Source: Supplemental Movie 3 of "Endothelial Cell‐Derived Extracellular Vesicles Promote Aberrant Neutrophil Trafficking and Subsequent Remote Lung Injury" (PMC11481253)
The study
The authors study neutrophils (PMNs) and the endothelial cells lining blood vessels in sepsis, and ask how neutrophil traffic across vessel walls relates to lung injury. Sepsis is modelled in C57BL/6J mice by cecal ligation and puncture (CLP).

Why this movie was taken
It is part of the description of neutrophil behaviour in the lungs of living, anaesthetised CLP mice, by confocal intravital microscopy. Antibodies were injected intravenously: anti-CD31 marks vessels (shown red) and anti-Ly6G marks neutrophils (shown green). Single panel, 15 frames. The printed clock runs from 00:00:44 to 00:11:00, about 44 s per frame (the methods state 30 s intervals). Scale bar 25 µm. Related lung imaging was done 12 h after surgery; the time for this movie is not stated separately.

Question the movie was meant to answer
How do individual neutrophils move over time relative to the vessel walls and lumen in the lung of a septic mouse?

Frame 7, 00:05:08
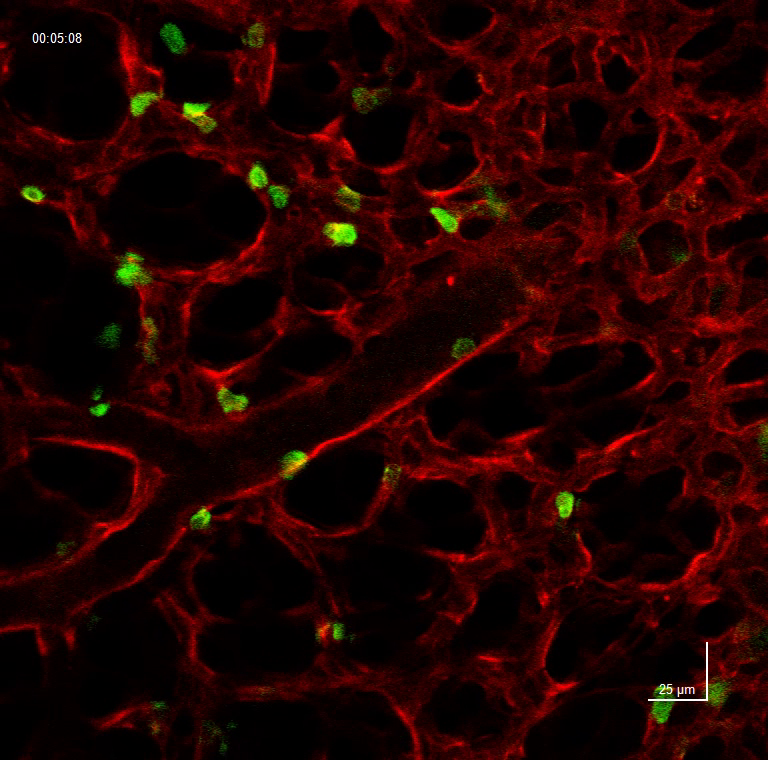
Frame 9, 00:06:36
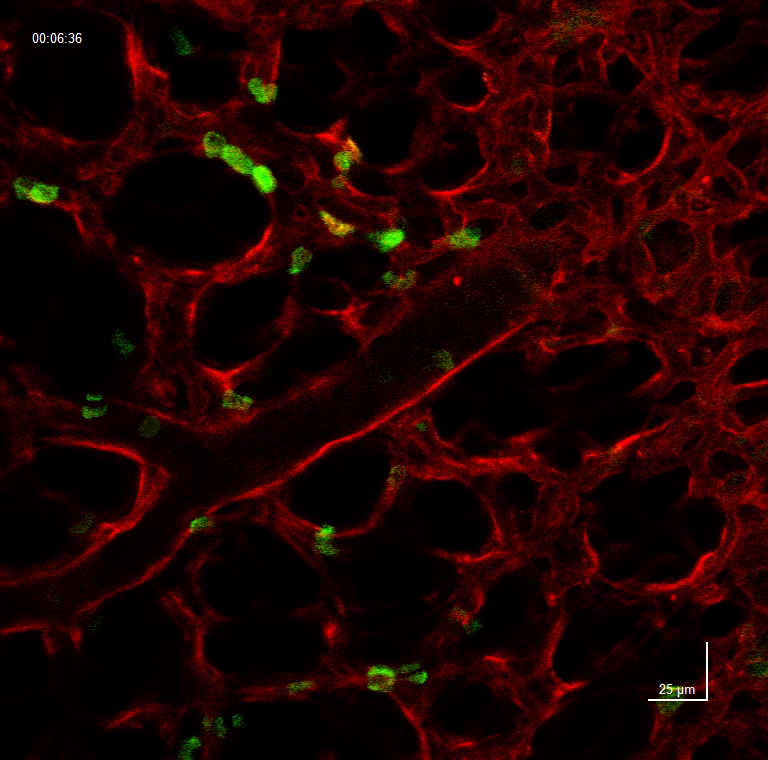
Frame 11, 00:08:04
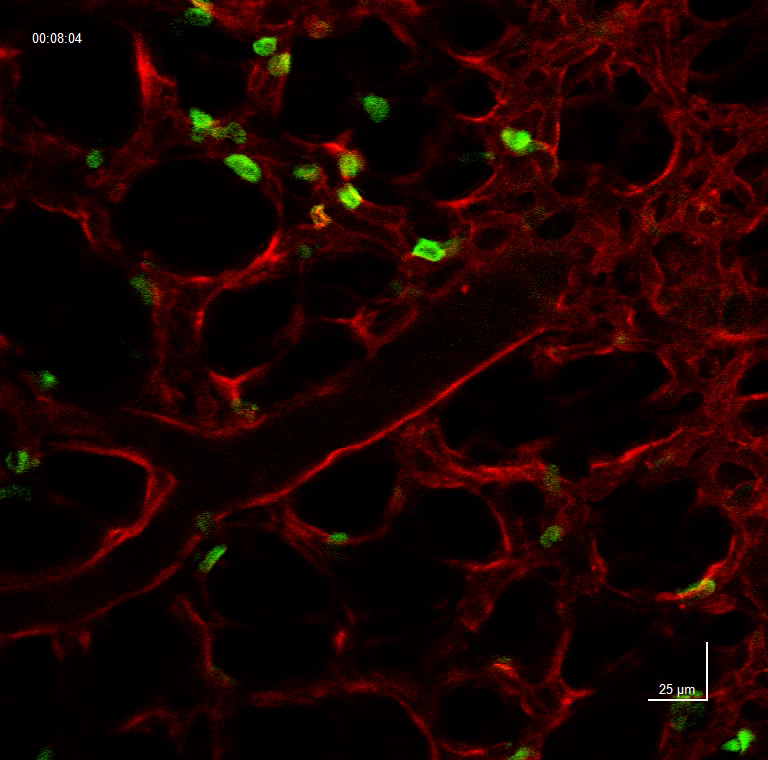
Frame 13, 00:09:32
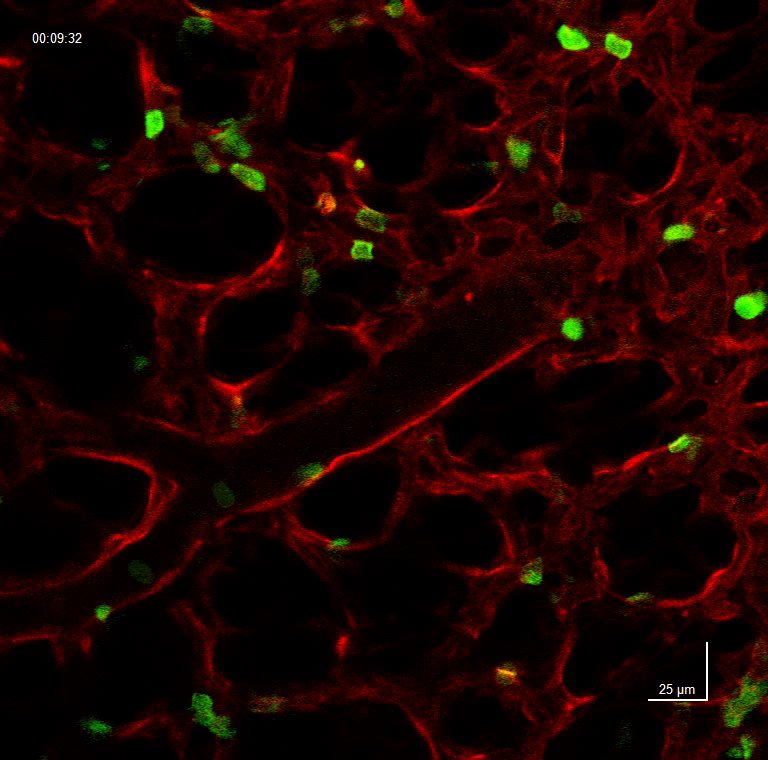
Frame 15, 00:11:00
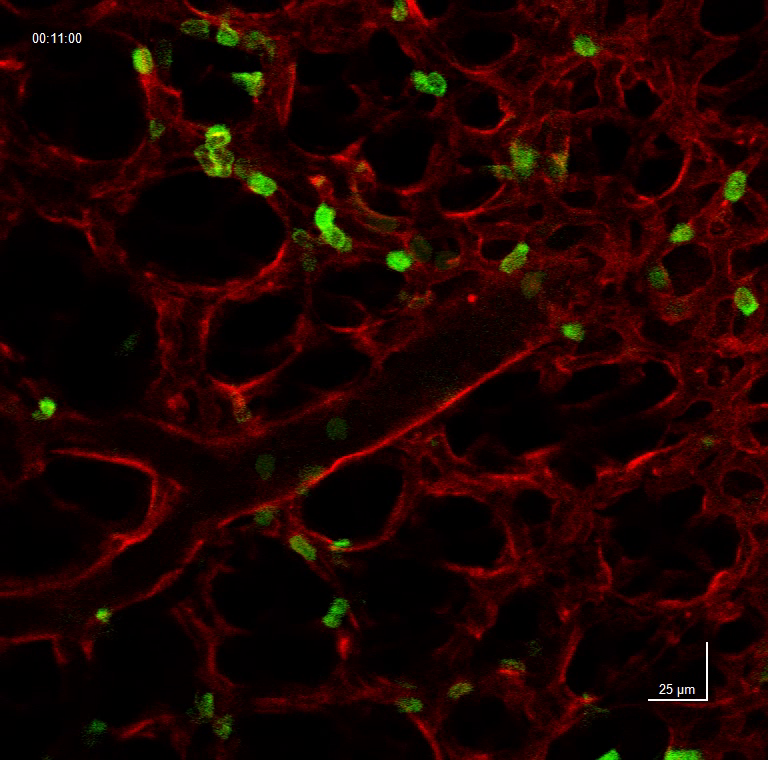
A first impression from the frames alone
Possible outward wall crossing, with a luminal cell later at nearly the same spot. Seen: a wall neutrophil is mostly luminal at 00:05:08, elongated and mostly beyond the CD31 line at 00:05:52, and gone at 00:06:36. A luminal wall cell occupies nearly the original spot at 00:09:32 and stays to the end while dimming. Inference: crossing followed by return would be reverse transendothelial migration. The four intervening frames without a cell there, continuous CD31 and a possible septal capillary opening leave a favoured adhesion site at least as likely. This bears directly on the movie's purpose.

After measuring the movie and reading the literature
Neutrophils revisit one corner of a lung vessel
In one septic mouse lung, a neutrophil shifts to the outside of a vessel-wall line and disappears, and about four minutes later a neutrophil sits at the same corner on the inside; whether it is the same cell was not tested, and repeated use of one spot by different cells is the simpler reading.

The decisive test, whether the later neutrophil is the earlier one, cannot be run on this movie: cells carry no individual label, and frames are 44 s apart. Nor can a capillary opening be tested without a plasma dye and z-stacks.

What is seen is real. After drift correction, a neutrophil on the lower wall is 52% luminal at 00:05:08, 50% outside the CD31 line at 00:05:52, and absent from the site at 00:06:36. After four empty frames a neutrophil sits within 2 px along the wall, 70% luminal, and dims until the end. The only other cell on the luminal face, a slow crawler, never has more than 11% of its signal outside where measurable, so the first cell's shift stands out: one clear shift among three visits.

I first read the second cell as also moving outward, which would argue against a return. A further test weakened that. The outside foot is seen in one frame, separates from the cell at higher thresholds, and the 11% outside is no more than the crawler shows. It may be another cell. The direction of the second visit is therefore suggestive only.

Two different cells at one corner remains the simpler account, about 55%. Luminal neutrophils pass by in frames 12-15, and only about half of cells have any neighbour within 20 px one frame later. Vacated sites are refilled elsewhere too, 7 of 139 within 5 px against 1.4% at random positions, though these counts are not independent. CD31 is weaker at this corner in every frame and a septum joins there, which would suit a capillary mouth; the septal cell that appears next is only weak support, with about a 36% chance of coincidence.

Evidence also goes the other way. The wall line is not visibly broken. Red brightness falls between the two key frames, so focus may contribute. In sham, one cell has 51% outside and then less, and in the other septic movie one cell at a weak-CD31 gap shifts toward the lumen. These show that apparent inward shifts occur, sham included; they do not show crossing.

The paper presents this movie as reverse migration, but Figure 2D marks a different cell. The Figure S3 image, of intestine, could not be opened. Repeat-use wall sites are known from PMC6456621; what is left is one lung example of unknown mechanism. Return of the same cell is neither shown nor excluded, at about 8%.

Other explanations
1. Outward crossing and return of the same cell (reverse TEM): about 8%. For: the same corner; the other movies contain shifts toward the lumen (CLP gap cell -3.1 to +2.1 um; sham cell 51 to 21% outside). Against: no abluminal-to-luminal frame here; four empty frames; free luminal cells in frames 12-15; only 52% of cells have any cell within 20 px one frame later. The second cell's direction no longer counts as strong evidence, since its foot rests on one frame.
2. Forward crossing without return: about 12%. For: 50% outside in frame 8. Against: no junction label, no lasting subendothelial cell, a similar picture in sham.
3. Tilted wall, thick optical section and focus drift as the whole explanation: about 25%. For: mean red falls from 33.7 to 26.0 between frames 7 and 8; the alveolar outline changes; the sham cell gives the same 51%. Against: the CD31 ridge stays within 1 px at the site in frames 7-8, and the crawler on the same wall never exceeds 11% (it was too faint to measure in frame 8, the critical frame).

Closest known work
Nearest: PMC6456621 (opened in part), neutrophils repeatedly crossing at hotspots in vessel walls. Same: more than one cell at one wall site. Different: crossing resolved there; here only position is. What is left as new: one example at a vessel-septum corner in lung, mechanism unknown.
PMC7190919 (opened in part): reverse TEM with labelling of breached cells, cremaster. Different: identity and crossing tested there, neither here.
PMC8284598 (opened in part): reverse TEM in aged tissue with tracking to lung.
PMC10503216 (opened in part): ICAM2 and exit hotspots, cultured endothelium.
PMC12077900 (opened in part): neutrophils retained inside lung capillaries after kidney injury, without extravasation.
PMC13419584 (opened, little relevant text returned).
PMC4740794 (title and abstract only): JAM-C and reverse-migrated neutrophils in pancreatitis lung injury.

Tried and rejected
Drift as the cause of the shared position: rejected after registration. Global bleaching: rejected. Outward direction of the second cell as proof against return: withdrawn after a check (one frame, foot separate at higher thresholds, fraction within the crawler range). Frame 9 septal cell as proof of capillary transit: downgraded (36% by chance). The crawler as source of the frame 13 cell: not established. Reuse as special to this corner: not supported, since it occurs elsewhere in the field. Sham sidedness after frame 8: discarded because of a registration jump.

